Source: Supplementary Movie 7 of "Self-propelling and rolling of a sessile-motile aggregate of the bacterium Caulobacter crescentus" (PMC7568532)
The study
The authors film rosettes of wild-type Caulobacter crescentus (CB15), which are clusters of stalked cells joined at a common core by their adhesive holdfasts. Some members may be dividing cells carrying a single flagellum, whose motor can turn clockwise or counterclockwise. The authors compare the behaviour of rosettes with that of solitary swimming swarmer cells.

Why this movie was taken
It follows one rosette over time for the analysis of direction changes and flagellar motor switching. Live cells in growth medium are sealed between two coverslips about 50 µm apart and viewed by phase contrast (100x oil objective, no fluorescent marker). A red-and-white dashed circle marks the rosette and the lower-right inset is an enlarged view of it. Red and blue lines are its track; the colours probably stand for the two motor directions, but the available text does not say which is which. In this study rosettes were followed by moving the stage by hand. The printed clock runs from 0.00 to about 33.3 s. No scale is given for this movie.

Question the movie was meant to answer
How, if at all, do the rosette's position, orientation and direction of travel change over time?

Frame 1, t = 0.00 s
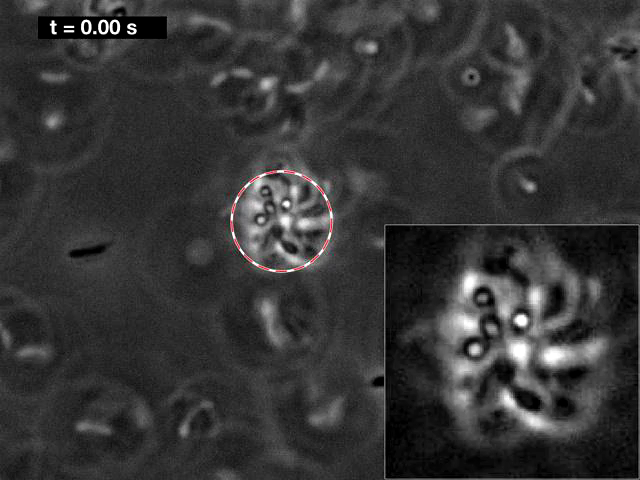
This rosette is a cluster of Caulobacter cells bound at their stalk tips by adhesive holdfasts, so their bodies radiate from a common core. Known biology supplies the engine: a predivisional cell builds one flagellum at the pole opposite its stalk, so in a rosette it sits at the outer end. An ion-driven motor turns this right-handed helix; in free swarmers, clockwise rotation pushes the cell body and counterclockwise rotation pulls it. On a rosette, clockwise thrust should therefore press inward toward the core and counterclockwise thrust should pull outward. At this scale inertia is negligible, so motion ends almost as soon as thrust does, and any thrust off the centre of drag also turns the cluster. The movie tests whether one or a few motors can move this load, and whether switching reverses it.

At time zero the rosette is intact and three-dimensional: some cells lie as elongated dark bodies radiating to one side, while several small ringed spots are probably cells seen nearly end-on. These spots could serve as landmarks for rotation. Flagella, stalks and holdfasts are not resolved, so the number of active motors is unknown. No track has been drawn yet, so one frame cannot say whether the rosette is already moving.

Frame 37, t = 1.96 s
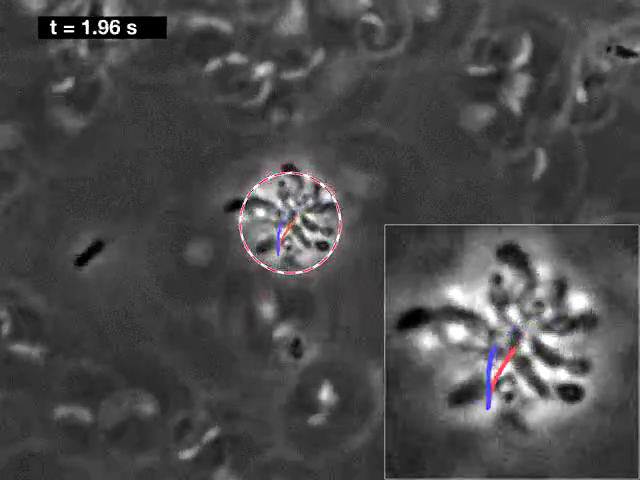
The rosette swims and then reverses, which fits a flagellar motor switching its rotation. For about the first second it travels steadily one way while turning counterclockwise as viewed, its ringed cells sweeping round the core together. Between 0.98 and 1.31 s it turns back, and the annotated track begins its second segment. The same cells now sweep clockwise about the core, so translation and turning reverse together. Surrounding bodies largely keep their places, which argues against drift or stage motion.

One off-centre motor reversing its thrust would explain both reversals at once, because without inertia motion follows the force. Coordinated switching by several motors is possible but less likely. The return path diverges from the outbound one, so the reversal is not a perfect retrace. More cells are now seen lengthwise, including a long one projecting sideways, suggesting the cluster also tilted or changed depth. Which segment is clockwise motor rotation remains undetermined.

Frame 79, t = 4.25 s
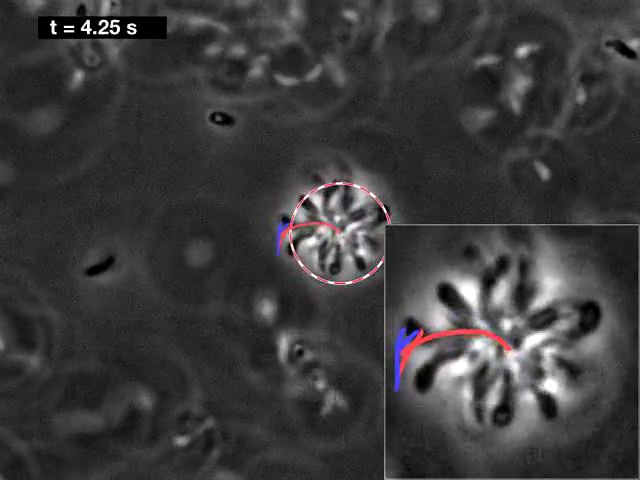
The rosette reverses twice more, probably because the same off-centre motor switches back and forth. Between 1.96 and 2.40 s it backs up a little and turns counterclockwise, as in its first run; it then nearly stops. From about 2.7 s it turns clockwise and soon swims past its earlier turning point. Each change of track annotation again accompanies a change in turning sense.

The last run is much longer. By 4.25 s two landmark cells, a ringed one and a long one, have each swept about 90° round the core, their angular spacing nearly unchanged, so the holdfast-bound cluster rotates almost as a rigid body. Its path bends clockwise by a roughly similar angle, as expected if thrust is fixed to the cluster and turns with it. This favours one dominant motor, although several keeping a constant balance could do the same. Unequal run lengths leave the rosette displaced and reoriented, while surrounding out-of-focus cells stay largely in place.

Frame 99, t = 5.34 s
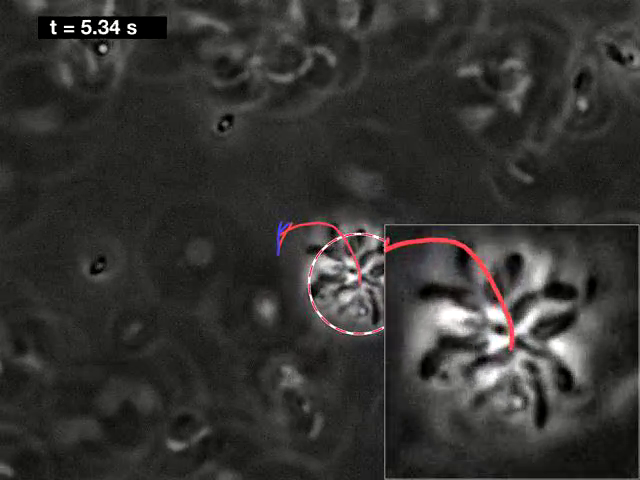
The rosette keeps swimming in one unbroken run, so its dominant motor probably has not switched since about 2.7 s. It travels about half its diameter at a nearly steady speed, with no reversal, while its cells keep sweeping clockwise round the core. Cells on the top and left flanks turn by about 45–60°, and the path bends clockwise by a similar angle. This strengthens the earlier inference of thrust fixed off-centre on the cluster: constant force and torque together would produce such a curved run.

The turn is not purely in the plane. The ringed cell at the bottom moves to the left flank and loses its ring, while another body comes into view lengthwise on the opposite side. The cluster therefore probably tilts as it swims, which could explain the unequal apparent turns without cells slipping at their holdfasts. Nearby solitary cells change orientation but barely travel, so bulk flow is unlikely to carry the rosette.

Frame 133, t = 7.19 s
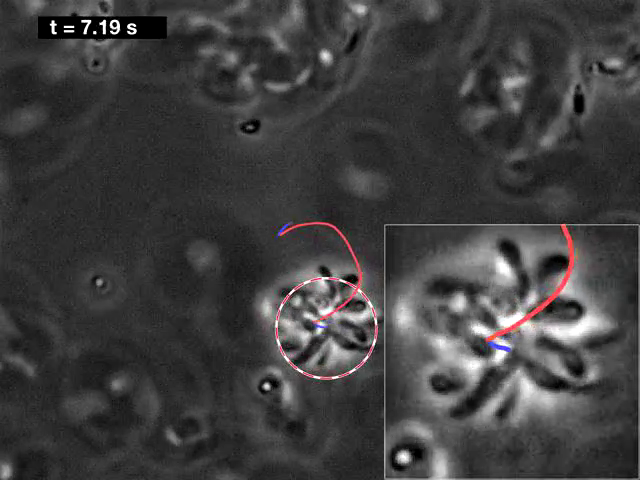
The rosette ends its longest run so far and reverses, probably because its dominant motor switches after about 4 s of thrust in one sense. It first keeps swimming, and its path keeps bending clockwise as its long cells sweep clockwise round the core, so the off-centre thrust persists. It then slows sharply after about 6.5 s, and by 7.19 s it has backed up about an eighth of its diameter on a new annotated segment. Its clockwise turning stops at about 6.6 s, and cells on the right and upper right then edge counterclockwise by roughly 10–20°, so turning and travel reverse together, as before.

The return leaves at roughly 40–55° from the outbound line, more than a simple sign change of thrust would give. The cluster hardly turned in the plane while it stalled, so tilt or a weaker second motor is a better guess than in-plane turning. From 6.3 to 6.9 s cells near the core appear as rings, then elongated bodies return. Rosette tilt, depth or a focus change could cause this, so the tilt I inferred earlier is less secure.

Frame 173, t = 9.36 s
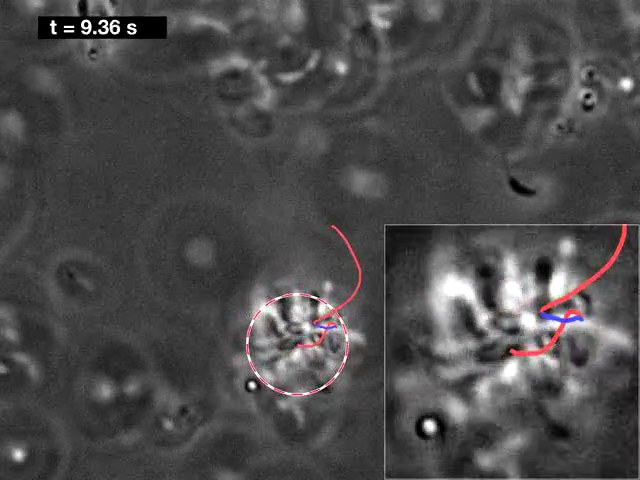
The rosette reverses once more, consistent with its dominant motor switching back after about 1.4 s. From 7.19 to 7.84 s it keeps backing up, slows and almost stalls about a quarter of its diameter from the turning point, while its long lower and flank cells sweep counterclockwise by roughly 30°, the same pairing of turning sense and annotation as in earlier runs. Between 7.84 and 8.27 s the track changes again; translation reverses and the cells then sweep clockwise round the core. The new run is fastest from about 8.3 to 8.7 s, then slows.

Its path bends clockwise by about 90° while the cluster turns clockwise by only about 40°, so thrust fixed off-centre gets the direction of bending right but a purely planar cluster does not explain its size. By 9.36 s its bodies look blurred and bright while a nearby solitary cell stays sharp, so the rosette has probably tilted or changed depth. Tilt would swing the in-plane part of the thrust further than the visible turn, and some slowing may be out-of-plane motion, not weaker thrust.

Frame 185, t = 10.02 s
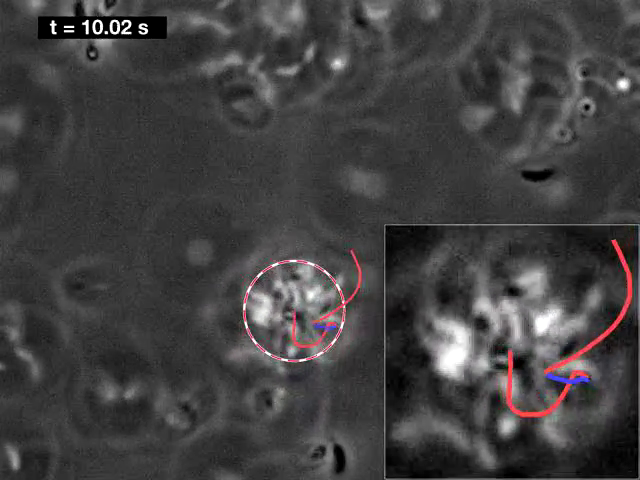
The rosette keeps swimming without reversing and then speeds up to the fastest travel so far, so its dominant motor has probably not switched since about 8 s. Its core creeps until about 9.6 s, its course swings clockwise by roughly another 50°, and it then accelerates to about 0.75 of its diameter per second on a straighter course, against about 0.5 in earlier runs. It ends about a third of its diameter away. The annotation stays unchanged. A small ringed body beside it is left behind rather than carried along, so it is not bound to the cluster and flow is unlikely to drive the run.

The upper cells also sweep clockwise, but only by about 25°, less than the path turns. Thrust fixed to a cluster turning purely in the plane would not give that mismatch. Probably the thrust pointed partly up or down during the slow phase, when a small tilt could greatly redirect its in-plane part. A ringed cell near the core appears and then fades, which fits tilting, though depth or focus could do the same. The recovery without reversal supports my earlier suggestion that the slowing was partly out-of-plane motion; a second motor remains possible.

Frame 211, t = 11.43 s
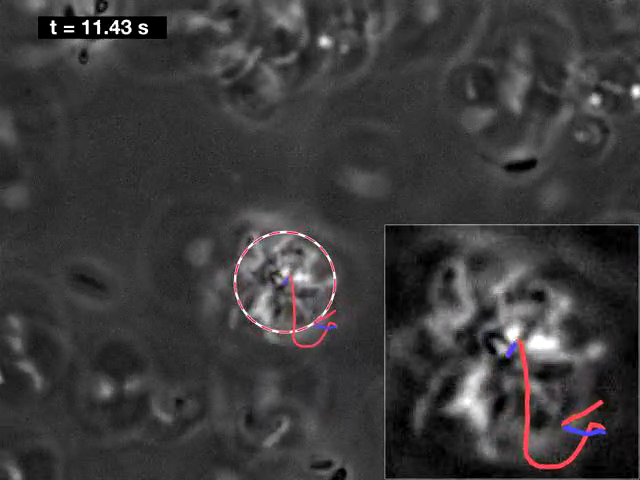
The rosette finishes its fast run and briefly backs up, so its dominant motor has probably switched again after about 2.7 s. It covers roughly a third of its diameter by 10.45 s, slows sharply and halts by about 10.8 s. Between 10.67 and 10.89 s the annotation changes; it then retreats less than a tenth of its diameter and stalls at about 11.1–11.2 s. By 11.43 s its cells are already turning clockwise again and the core has just begun to edge forward, although the annotation has not changed.

During the run, a small outlying body on the flank sweeps clockwise by about 30°, and that turning fades as translation fades, as expected if one thrust drives both. Yet the path stays nearly straight, even veering slightly counterclockwise, so in-plane thrust fixed to the cluster is not a complete description here. The retreat brings only about 5° of counterclockwise turning, as weak as its translation. Long upper bodies meanwhile lose clarity and a dark ringed cell appears beside the core, while a nearby solitary cell stays sharp. The rosette therefore probably tilts or changes depth, and much of the new thrust may point out of the plane. A second, opposing motor could also explain so weak a retreat.

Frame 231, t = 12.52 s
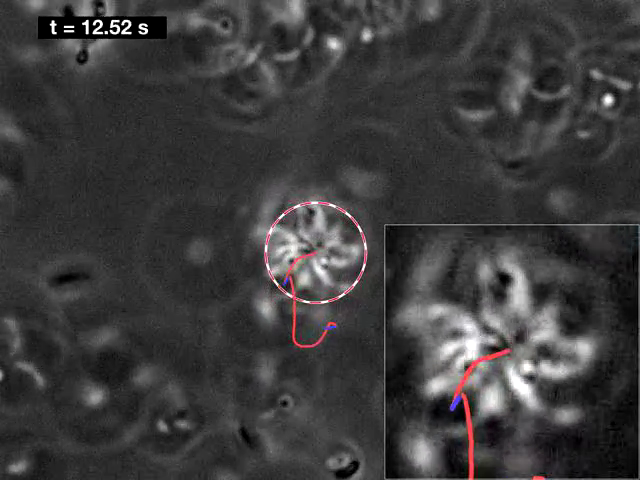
The rosette is leaving its weak retreat for a new run, probably because its dominant motor has switched back after less than a second. The core is already creeping forward at 11.43 s; it gathers speed almost opposite to its retreat, and the annotation follows between 11.54 and 11.76 s. It then swims about 0.4 of its diameter by 12.52 s at a fairly steady speed.

The cluster again turns clockwise as one body: a ringed upper cell and a small outlying body on the flank each sweep about 40–45° round the core, and the path bends by a similar angle. Here, unlike in the previous run, thrust fixed to the cluster and turning with it is a sufficient description. A bright body at the lower flank stays behind as the rosette leaves, so it is probably not holdfast-bound.

The cells now appear as radiating petals, but solitary cells elsewhere change sharpness too, so refocusing probably contributes and rosette tilt cannot be read from this change.

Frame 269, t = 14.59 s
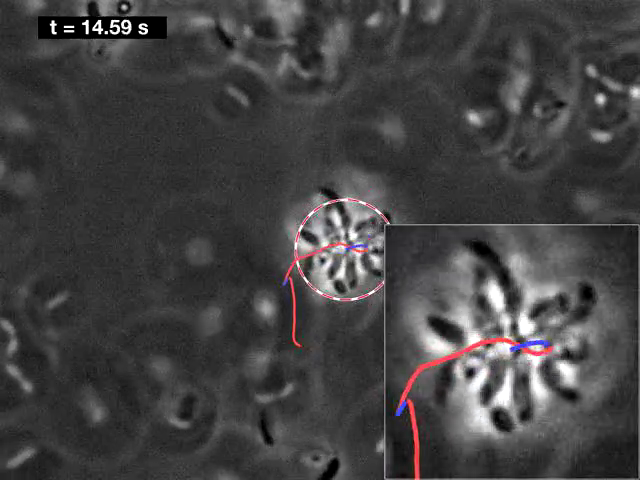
The rosette ends a run of about 2.4 s and swims back, probably because its dominant motor switches between 13.94 and 14.26 s. After moving about another half-diameter outward, it retreats about a quarter-diameter by 14.59 s, at least as fast as it came and close to its outgoing line. The weak previous retreat was therefore not inherent to this motor direction, which favours out-of-plane thrust or transient opposition then.

Turning reverses too: a ringed cell at the lower edge sweeps clockwise by roughly 20°, then returns by a similar angle. This coupled, near-retracing reversal is what a sign change in one off-centre thrust should produce.

Yet late in the outward run the path bends counterclockwise while the cluster still turns clockwise, so thrust fixed to a purely planar rotor is again insufficient. An upper ringed cell also appears to move inward toward the core, suggesting tilt. About ten bodies finally radiate sharply, but nearby solitary cells also change sharpness, so refocusing contributes.

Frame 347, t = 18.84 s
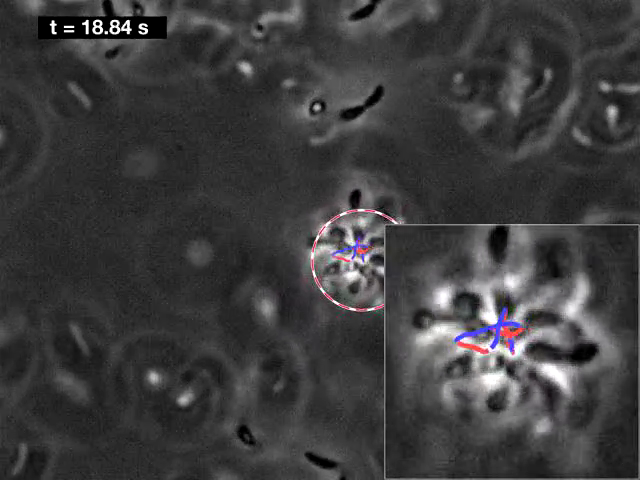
The rosette shifts from long runs to short, frequently interrupted ones, so its dominant motor probably switches more often and the cluster makes little headway. It finishes its retreat and reverses at about 15.2 s, then starts another segment soon after 16.0 s. After turning back again at about 17 s, it covers less than a tenth of its diameter from 17.42 to 18.84 s, despite further brief changes of annotation. Four seconds of swimming leave it displaced only about a fifth of its diameter.

Turning still flips with the legs where it can be followed: roughly 40° clockwise to 16.1 s, a little counterclockwise to 17 s, then roughly 45° clockwise to 17.9 s. The change at about 16.1 s sends it off at nearly 90° instead of straight back, just as several cells near the core appear as rings. The cluster has therefore probably tilted, redirecting its thrust, although refocusing could also make the rings, and a second motor remains possible. The final creep could likewise be out-of-plane thrust or opposing motors.

A second, much smaller rosette, about four cells on one core, comes to about one rosette diameter away, nearest at around 17 s, turning as it goes, then moves off. The large rosette neither joins it nor follows it, but its flow or a touching cell could have disturbed the larger cluster. Independent motion of the two argues against bulk flow.

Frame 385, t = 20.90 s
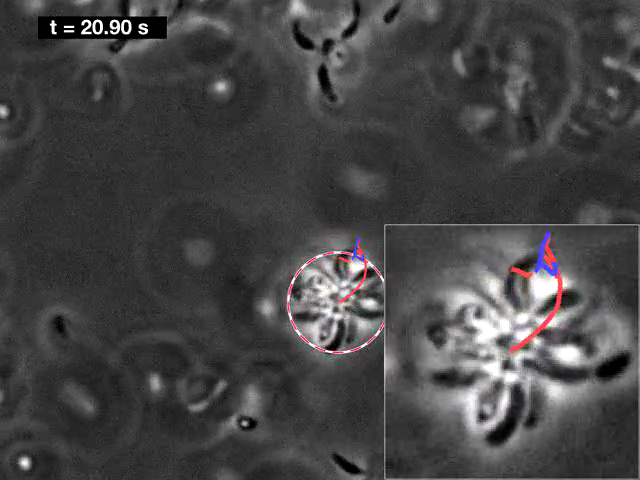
The rosette breaks out of its stuttering phase into a sustained run, probably because its dominant motor now holds one rotation sense instead of switching about once a second. It barely moves until the annotation changes between 19.16 and 19.82 s. It then swims about half its diameter by 20.90 s at a nearly steady speed.

Its petals sweep clockwise together by about 75° from 19.4 s: from 20.25 s a long outlying cell and a lower one each turn about 35°, while the path bends clockwise by a similar angle. Thrust fixed off-centre on the cluster is again a nearly sufficient description, so the motor and its attachment apparently survived the stutter unchanged.

Ringed cells near the core at 19.16 s lengthen as the run begins. Tilt bringing thrust into the plane could explain this, but out-of-focus bodies change too, so refocusing contributes.

The long cell that stood above the rosette is swept round and carried along as the run begins, keeping its distance from the core until it blurs at about 20.5 s, so it is a holdfast-bound member. The small four-cell rosette meanwhile swims the opposite way, turning on its own, while distant bodies stay put, which argues against flow and stage motion respectively.

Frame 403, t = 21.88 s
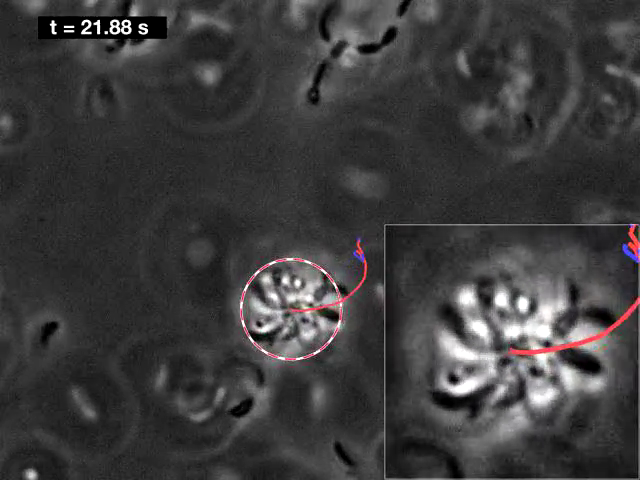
The rosette continues its sustained run, so its dominant motor has probably held one rotation sense for about two seconds since the stutter. It swims nearly another half-diameter at a fairly steady speed, with no change of annotation.

Its cells sweep clockwise round the core together. A long lower cell turns about 35°, while cells on the left and upper right flanks turn about 50–55°, and the path bends clockwise by roughly 45°. Thrust fixed off-centre on a nearly rigid cluster again largely explains both motions. The unequal turns suggest some tilt.

The outlying long cell is carried along and swept about 30° before it fades, between 21.34 and 21.78 s. Tilt probably takes it out of focus, since upper cells become bright and rounded meanwhile. It could instead have detached, perhaps as a newly divided swarmer, but no departing cell can be traced securely. The run continues through its disappearance, so it probably does not carry the dominant motor if it did leave.

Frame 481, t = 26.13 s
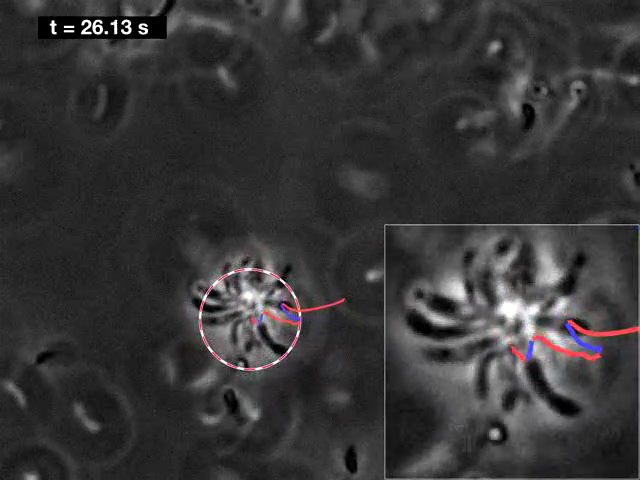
The rosette leaves its sustained run and shuttles back and forth, so its dominant motor is probably switching about once a second again. The run first bends further clockwise, then ends at about 22.4 s, and the rosette backs away by about a quarter of its diameter. It turns around at about 23.4 s, advances more than a third, then makes two short legs of about a tenth each. These partly cancelling legs leave it only about 0.4 diameter from where it was at 21.88 s.

Turning still reverses with translation. Its long cells swing clockwise, back counterclockwise by about 35–40°, clockwise by about 50°, then back and forth by 10–20°. By 26.13 s a left-flank cell and a curved lower cell are nearly back in their 24.72 s arrangement, so the holdfasts keep the cluster rigid through repeated reversals.

From about 22.5 to 23 s a long outlying cell comes into view at the lower edge, near where rigid turning would have carried the one that faded earlier, so that cell was probably tilted out of focus, not released. It is pinched near its middle, as a dividing cell would be, which makes it a possible carrier of a flagellum, though none is resolved.

The retreat after 24.72 s leaves well off the incoming line, as in earlier imperfect retraces. Changing rings and petal lengths suggest tilt redirected the thrust, although refocusing or a second motor could contribute.

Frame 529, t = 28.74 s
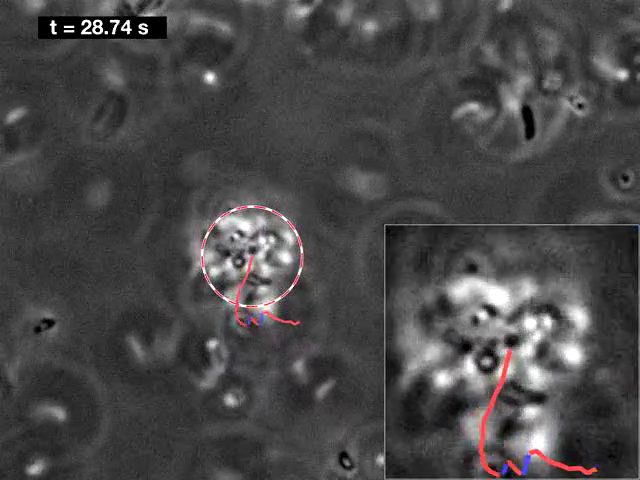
The rosette makes one more brief reversal, then breaks out of shuttling into a sustained run, as expected if its dominant motor switches twice within about a second and then holds one rotation sense for about two. From about 26.0 to 26.6 s it backs up about a tenth of its diameter while its left-flank cells sweep counterclockwise by roughly 15°. Headway and turning are both small, so the opposing thrust was brief, weak in the plane, or both.

The annotation changes by about 26.7 s, and the core creeps on until about 27.4 s while the left-flank cells start back clockwise by 10–15°. The rosette then picks up speed and travels about two-thirds of its diameter by 28.74 s. Its path bends clockwise by roughly 70–80° from the start of the run, while the cluster turns clockwise by about 55°, broadly consistent with thrust fixed off-centre, with some tilt.

After 27.87 s, lengthwise petals give way to rings and bright blur while some solitary cells stay sharp. The rosette has therefore probably tilted or changed depth, not come apart, since the pattern keeps turning clockwise as a whole.

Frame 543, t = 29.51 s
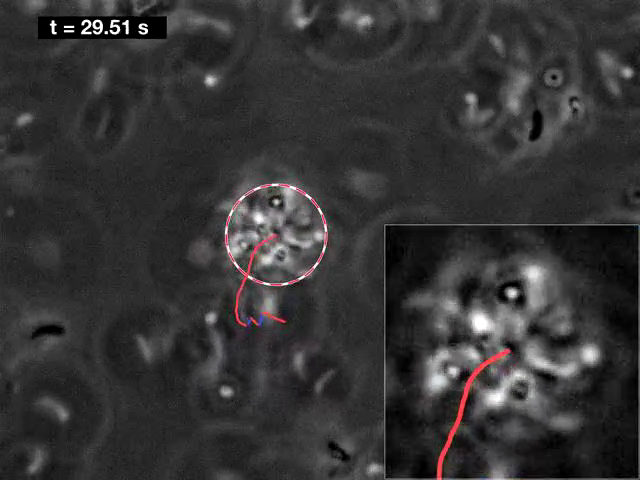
The rosette sustains its run, so its dominant motor has probably held one rotation sense for nearly 3 s, since about 26.7 s. It swims nearly another third of its diameter at much the same speed, without a change of annotation.

It keeps turning clockwise. Two ringed cells, one at the top and one on the lower left, keep a nearly constant separation while the line joining them rotates by roughly 45°; the pattern as a whole turns about 30°. The path bends by 45–50°, roughly as expected if thrust is fixed off-centre on a rigid cluster.

Relative to the tracked core, however, the upper ringed cell moves inward and the left one outward. Refocusing alone should not shift cells this way. The two probably sit at a similar height above or below the core and slide sideways together as the cluster tilts, although the tracked point might not mark the true core. Tilt would also explain why this pair appears to turn more than the rest, and would help explain the petals returning beneath them by 29.18 s.

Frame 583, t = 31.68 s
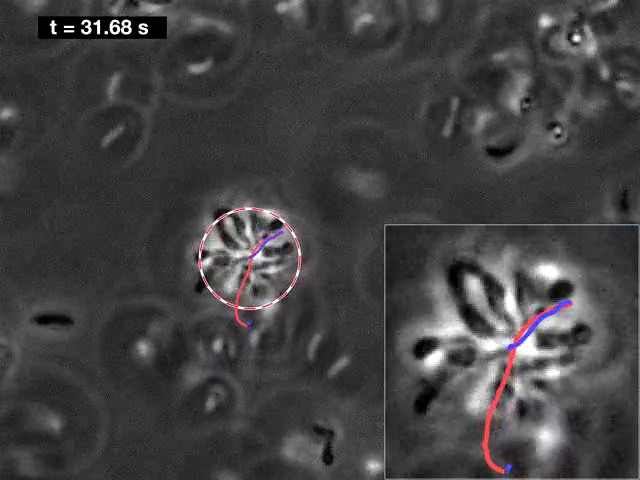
The rosette ends a run of about 3 s and backs up almost along its incoming path, as expected if its dominant motor switches. It first slows and advances less than a tenth of its diameter while its ringed cells still sweep clockwise. Between 29.83 and 30.27 s the annotation changes, and the core then retreats about 0.4 diameter, fastest from about 30.3 to 31.4 s, before nearly stalling by 31.68 s.

Turning reverses as well: the cells sweep counterclockwise by roughly 30° by 30.92 s and by about another 30° by 31.68 s, the largest counterclockwise turn since the one at about 7–8 s. This close retrace with coupled turning is what a sign change in one off-centre thrust should produce, without needing a second motor.

The rings give way to about ten petals radiating from one point, showing the shared holdfast attachment intact. A solitary cell stays sharp meanwhile, so the rosette has probably tilted or changed depth, although refocusing could contribute. Out-of-plane thrust might explain the final stall.

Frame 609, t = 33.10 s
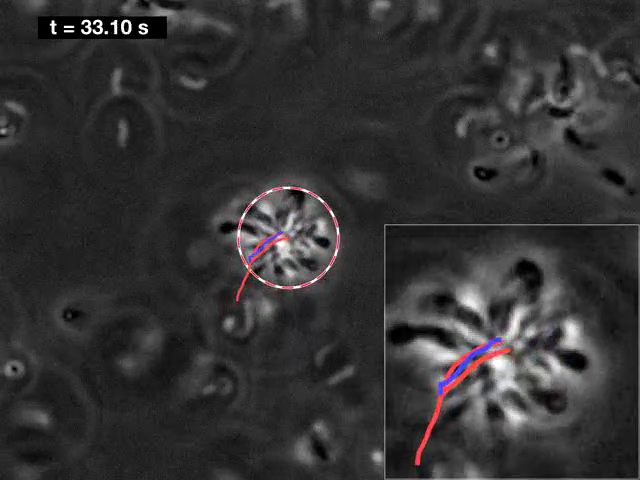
The rosette stalls, then swims forward again, probably because its dominant motor switches back after about 2 s in the retreating sense. Until about 32 s its core barely moves, while the upper and lower-left cells turn roughly another 10° counterclockwise. The annotation changes between 31.90 and 32.23 s, and the cluster then travels about 0.4 of its diameter at a nearly steady speed, close beside its retreat line.

Turning reverses with it: from 32.23 s, upper, left and right cells all sweep clockwise by about 45–60°, keeping roughly their spacing, so the holdfast-bound cluster still turns almost rigidly. The path bends clockwise by only about 25–30°, so in-plane thrust fixed to the cluster is again incomplete; some tilt or a minor second motor may contribute.

Across the movie, repeated coupled reversals favour one off-centre switching motor moving the whole rosette, though the annotated segments still cannot be assigned to clockwise or counterclockwise motor rotation.

